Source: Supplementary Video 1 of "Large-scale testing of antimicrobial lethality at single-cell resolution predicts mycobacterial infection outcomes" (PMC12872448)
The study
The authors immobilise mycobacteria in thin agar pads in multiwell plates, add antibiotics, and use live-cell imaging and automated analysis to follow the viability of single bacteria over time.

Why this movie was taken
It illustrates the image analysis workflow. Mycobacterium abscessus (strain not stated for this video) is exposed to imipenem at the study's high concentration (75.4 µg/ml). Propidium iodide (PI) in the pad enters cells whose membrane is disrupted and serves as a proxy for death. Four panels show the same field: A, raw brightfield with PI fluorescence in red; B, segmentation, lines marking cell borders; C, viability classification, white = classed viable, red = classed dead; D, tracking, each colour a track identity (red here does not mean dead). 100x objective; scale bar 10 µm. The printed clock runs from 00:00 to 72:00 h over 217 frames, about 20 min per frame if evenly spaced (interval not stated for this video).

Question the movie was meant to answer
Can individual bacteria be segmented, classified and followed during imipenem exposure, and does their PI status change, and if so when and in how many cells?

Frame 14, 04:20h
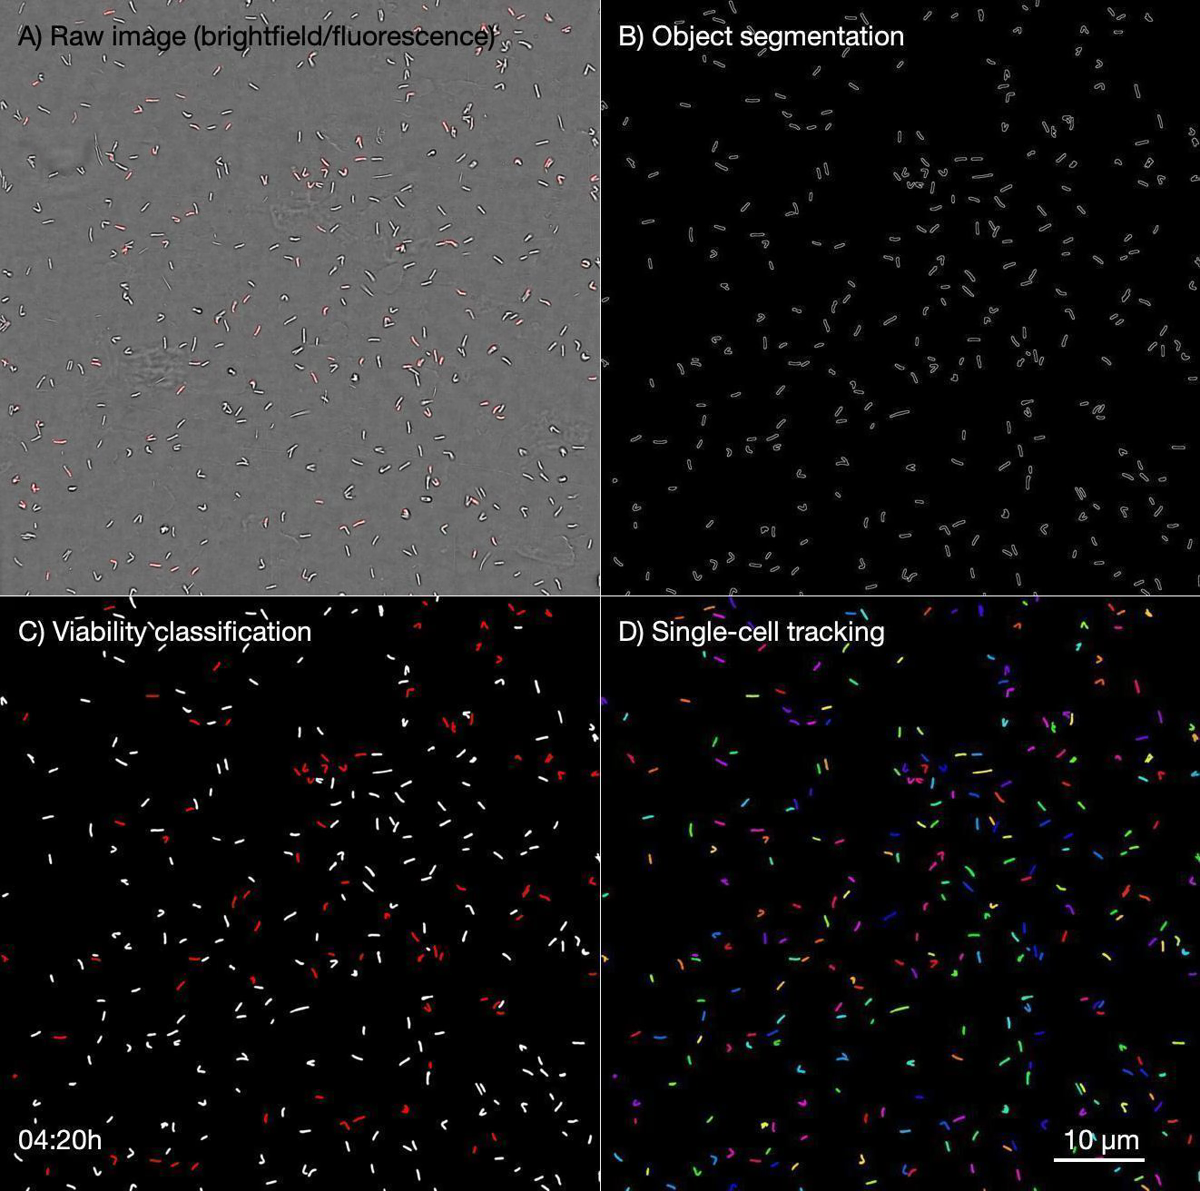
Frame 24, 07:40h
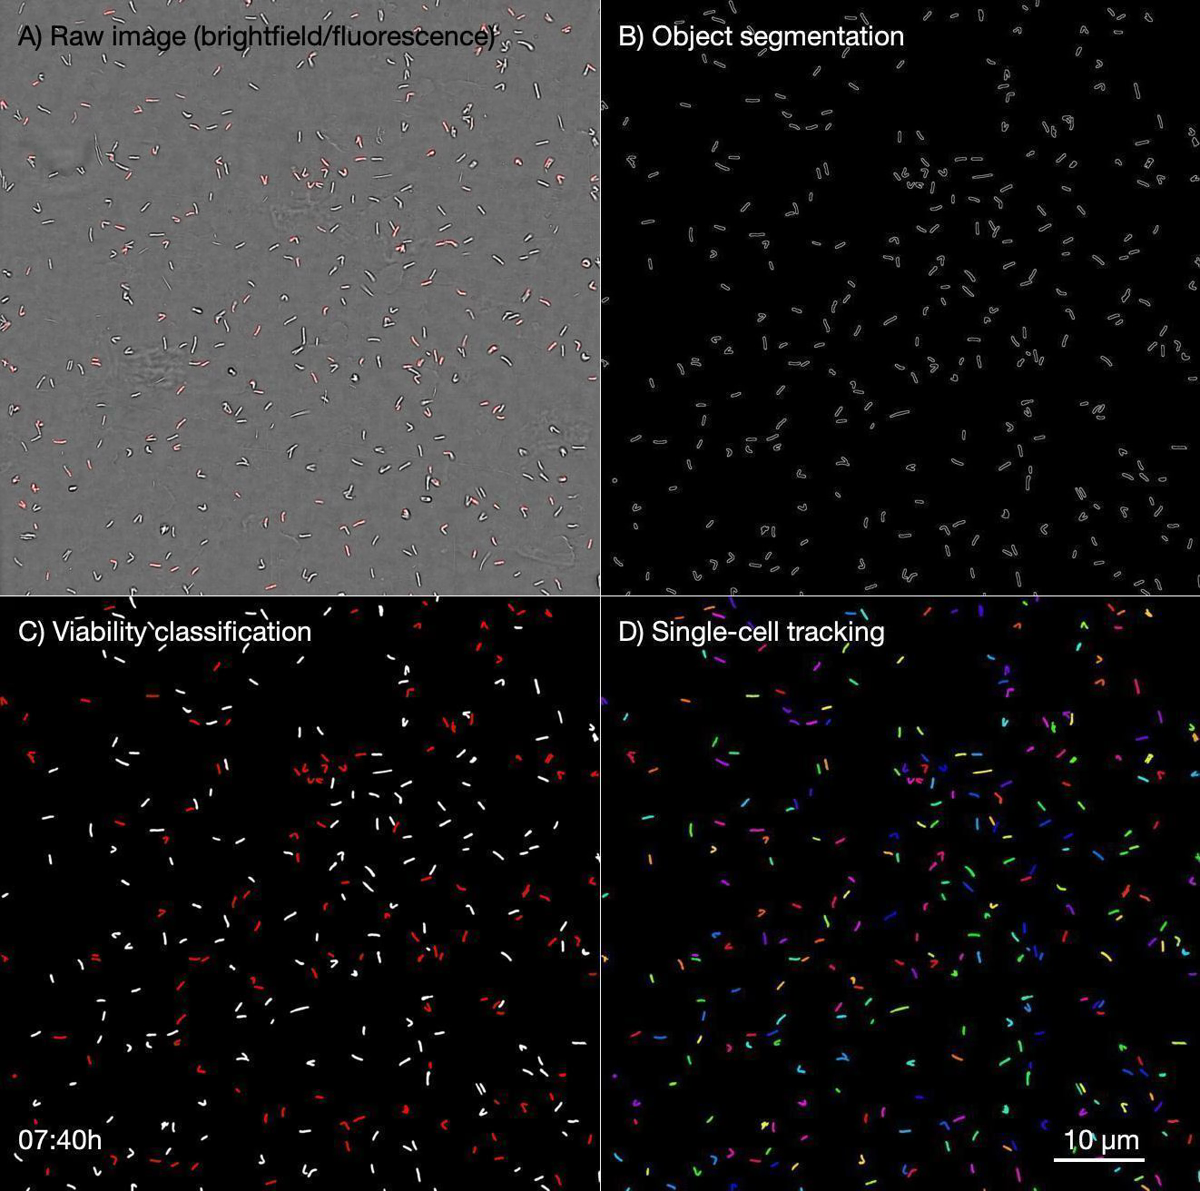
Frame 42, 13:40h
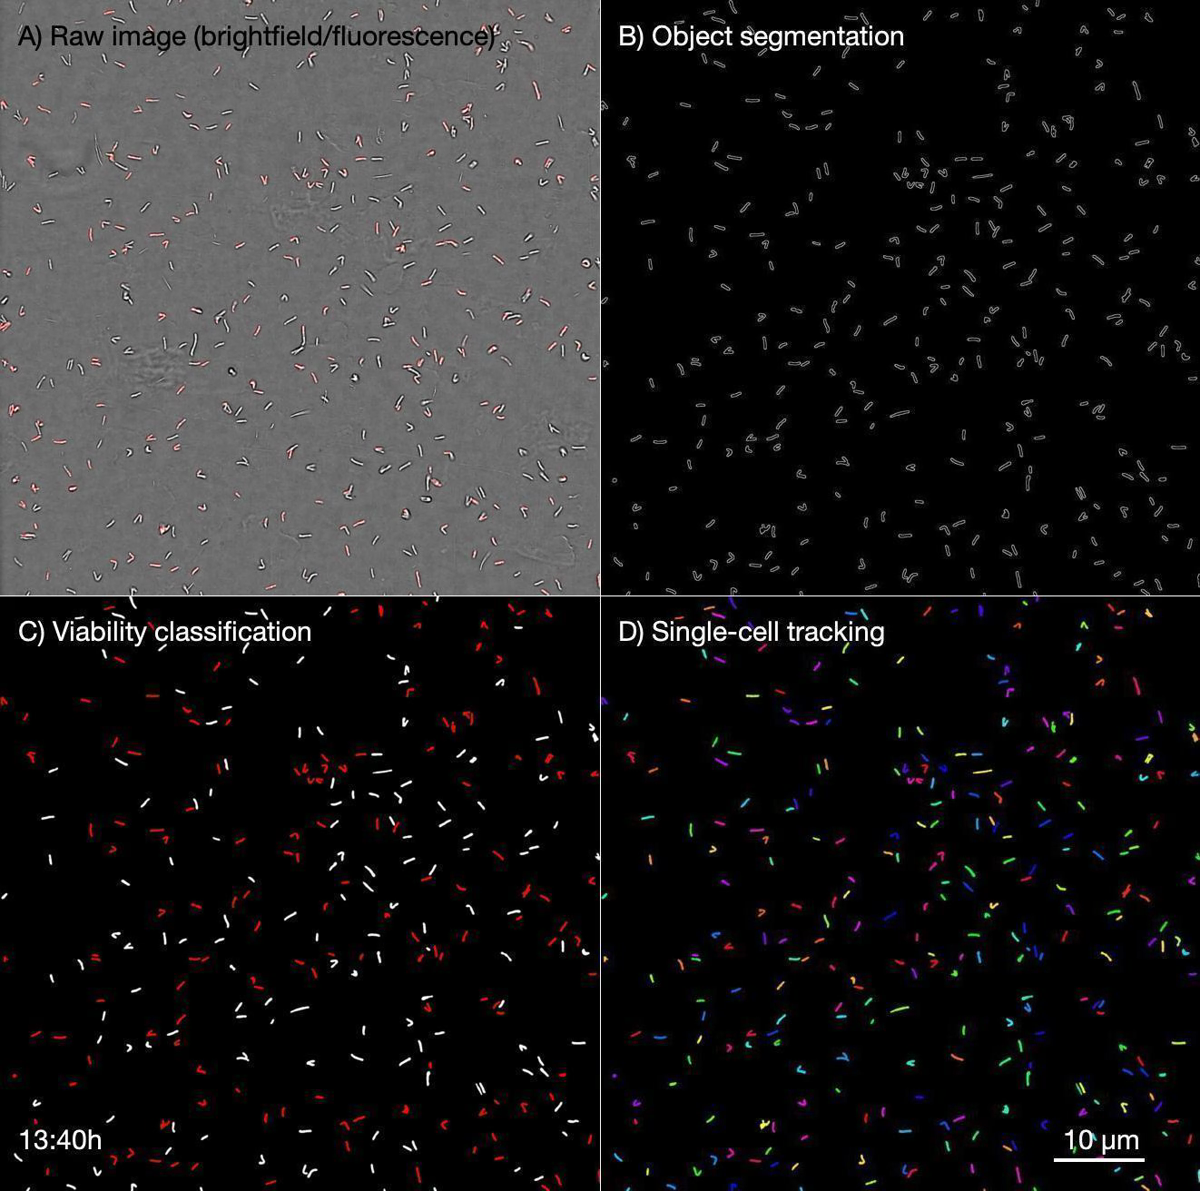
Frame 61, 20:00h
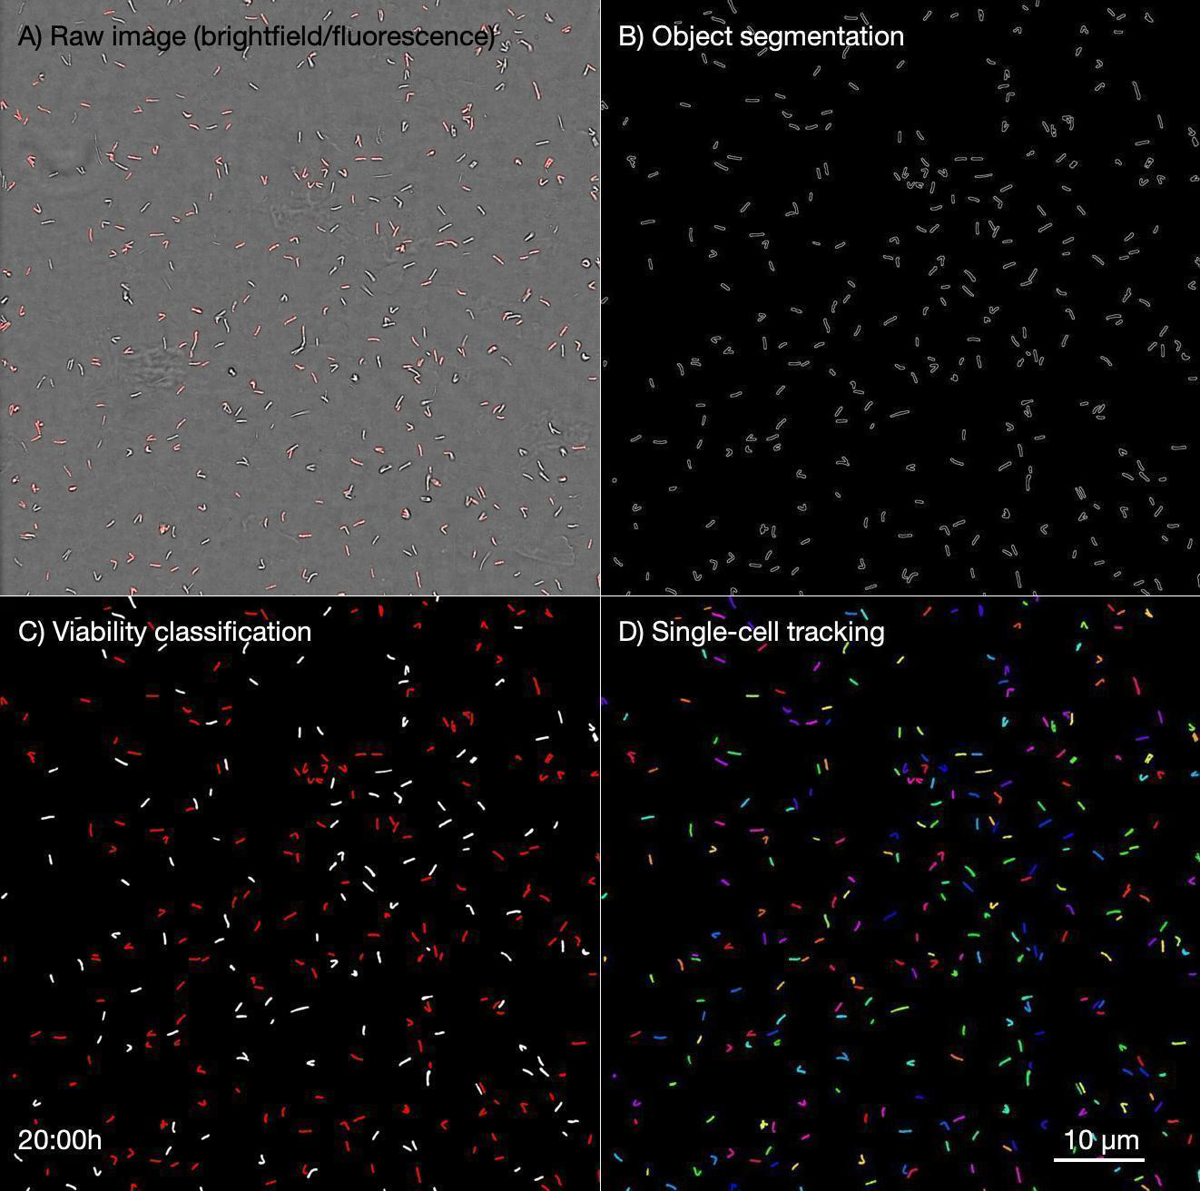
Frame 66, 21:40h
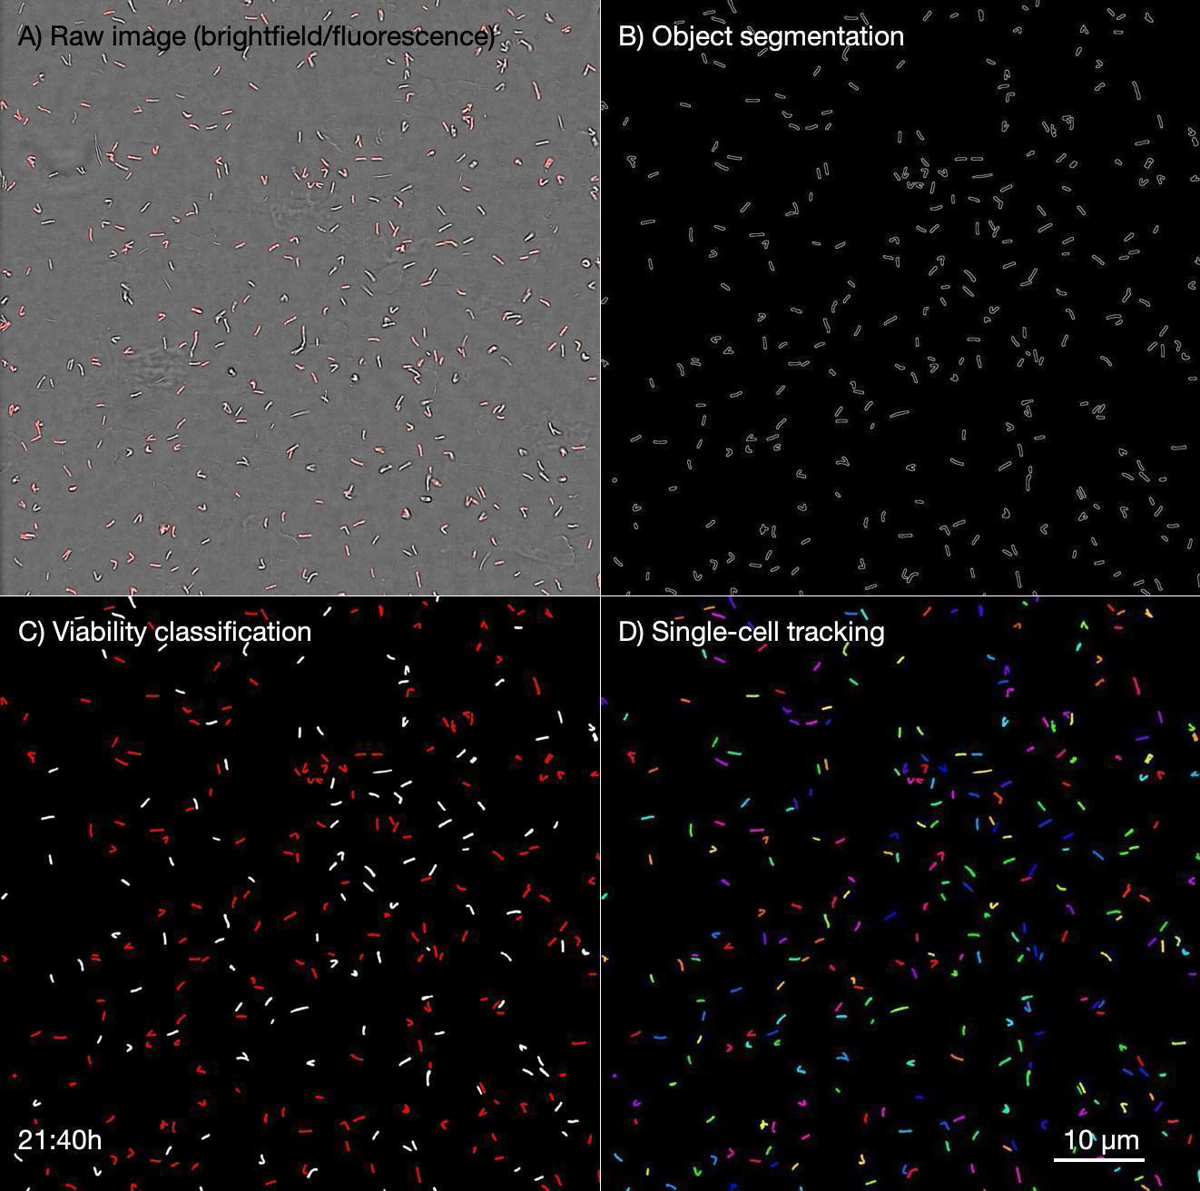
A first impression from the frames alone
Filament tripled in length and admitted PI at both ends before its middle. Seen: while most rods stopped at about 1.2 times their starting length, this one reached about three times by 17:40. It admitted PI at about 18:00 and stopped lengthening, with the two ends stained more strongly than the middle. Known: imipenem can make this species filament, and mycobacteria grow at their poles. Inference: the newest polar wall may fail first, or undivided septa may split the filament into compartments that leak separately. Uneven nucleoid distribution could give the same pattern, because PI reports DNA.

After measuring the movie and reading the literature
One drug-lengthened bacterium dies in sections, hours apart
Under imipenem, one Mycobacterium abscessus rod grew to three times its starting length; its two ends then let in a death-marking dye within about 20 minutes of each other, while most of its middle stayed almost free of dye for about another 29 hours, as if internal barriers, which were not imaged, had divided it.

The first reader's description holds for one rod. It lengthened at both ends from 0.93 to 2.86 um, about threefold, by 17:40, while the median isolated rod reached 1.23 times its first length. The upper end took up propidium iodide at 18:00 and the lower end one frame later, as growth stopped.

Two things limit the explanation. No septum or membrane stain exists, and the substitute I could test, a brightfield notch before dye entry, was not found in this filament; a clear dip appears only afterwards. Also, the middle did respond when the ends failed: its rim paled by 8.9 grey levels and it showed faint dye.

What followed favours separate sections. By frames 70-90 the middle's rim was back within the range of unstained rods (+2.2), while both ends remained pale. At 47:00, about 29 hours after the ends, the middle gained dye and its rim stepped by 11.2; none of 244 rods without a dye change moved by more than 4.2 in those frames, and the two ends did not move. The event is therefore local and not a display step. The lower end had meanwhile lost its dye.

How common is it? Of six rods of at least 16 pixels that I followed, two stained in sections, three filled within one to four frames, and one was an unreadable cluster. The second staged rod stained in halves about 43 hours apart, with a shallow dip at the boundary about when dye first entered, but it touches a neighbour. Ends before middle is one rod. Elongation by itself does not give staging: another threefold rod stained all at once.

I infer that barriers, probably septa from uncompleted division, split the filament (about 70%). That new polar wall fails first is weakly supported: early stain covers some old wall, and the second rod does not fit. Exclusion of dye does not prove the middle was alive.

The paper does not report this. Both rods are missing from panels C and D in all 217 frames, while a neighbour is present throughout; its rules discard objects of abnormal size or changing area. Figs 1 and 3, Extended Data Figs 1 and 2, the supplement and the review file show pooled or single-cell classifications only.

The nearest known result is Corynebacterium glutamicum with one dead and one living pole under antibiotics, and fading dye. Imipenem filaments and multiseptate cells are known in M. abscessus. What remains new is the order and the 29-hour gap, in one cell. The washout movie showed no comparable case but could hardly test it.

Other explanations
1. New polar wall fails first, causing the order (15%; can coexist with barriers). FOR: original rod spans axis 13.5-22 px, late middle 17-24, both ends extended. AGAINST: early PI at the upper end reaches 15-16 px, in old wall; in the second rod one half including its new end stayed negative 43 h; three other strongly elongated rods (3.0x, 2.1x, 1.9x) stained nearly at once. No wall label exists.
2. Single leaky cytoplasm with a nucleoid-poor middle (8%). FOR: the middle paled by 8.9 when the ends failed. AGAINST: that returned to +2.2 by f70-90; later the middle gained PI and paled in step at f142. A DNA stain is missing.
3. A slow or resealing leak in one undivided cell (about 5%). FOR: weak transient PI in the middle at f56-62. AGAINST: nearly dark for most of the next 29 h, then an abrupt local step.
4. Overlay or compression artefact (under 3%). AGAINST: rim test with same-frame null; the lower end stays pale after its red is gone.
5. Abutting cells: low for the main filament, which is one 8.5-px rod at f1; not excluded for the lower part of the second rod.

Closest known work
Nearest: PMC5007472 (opened). Corynebacterium glutamicum with live PI: segmented cells with a dead PI-positive pole and a viable pole, attributed to incomplete division, and PI fading with DNA loss. Same: section-wise death and fading. Left as new: an imipenem-elongated M. abscessus rod, both ends before the middle, and the roughly 29-h gap, in one cell.
PMC11823594 (opened): imipenem makes M. abscessus filamentous, mostly in the dead gate at 24 h; no time course along a filament in the passages read.
PMC9170245 (opened): PBP-lipo depletion gives elongation and multiple septa; no staged death in the passages read.
PMC4990651, PMC4909990 (not opened; hits): cross-membrane compartments in Streptomyces.

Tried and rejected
Three-bin survey of 241 rods: no other ends-first rod, but it missed the known filament, so the null was discarded. Five-bin sustained-onset survey of 144 isolated rods recovers the filament (55, 55, 82, 142, 56); 33 of 135 stained rods are flagged staggered by 15 frames or more, many from dim end-bins or blurred cells, so no frequency is claimed; 4 of 12 rods grown over 1.5x are flagged, no clear enrichment. Earlier rim comparison was disturbed by field steps; replaced by the same-frame null (the first attempt in a check returned NaN). Septal notch before PI: not found in the main filament. The f58 length drop in a check is a threshold artefact. Rod 482,428, at first a candidate (onsets 37, 84, 84), proved to be a contact cluster. Movie 2 search had low power.

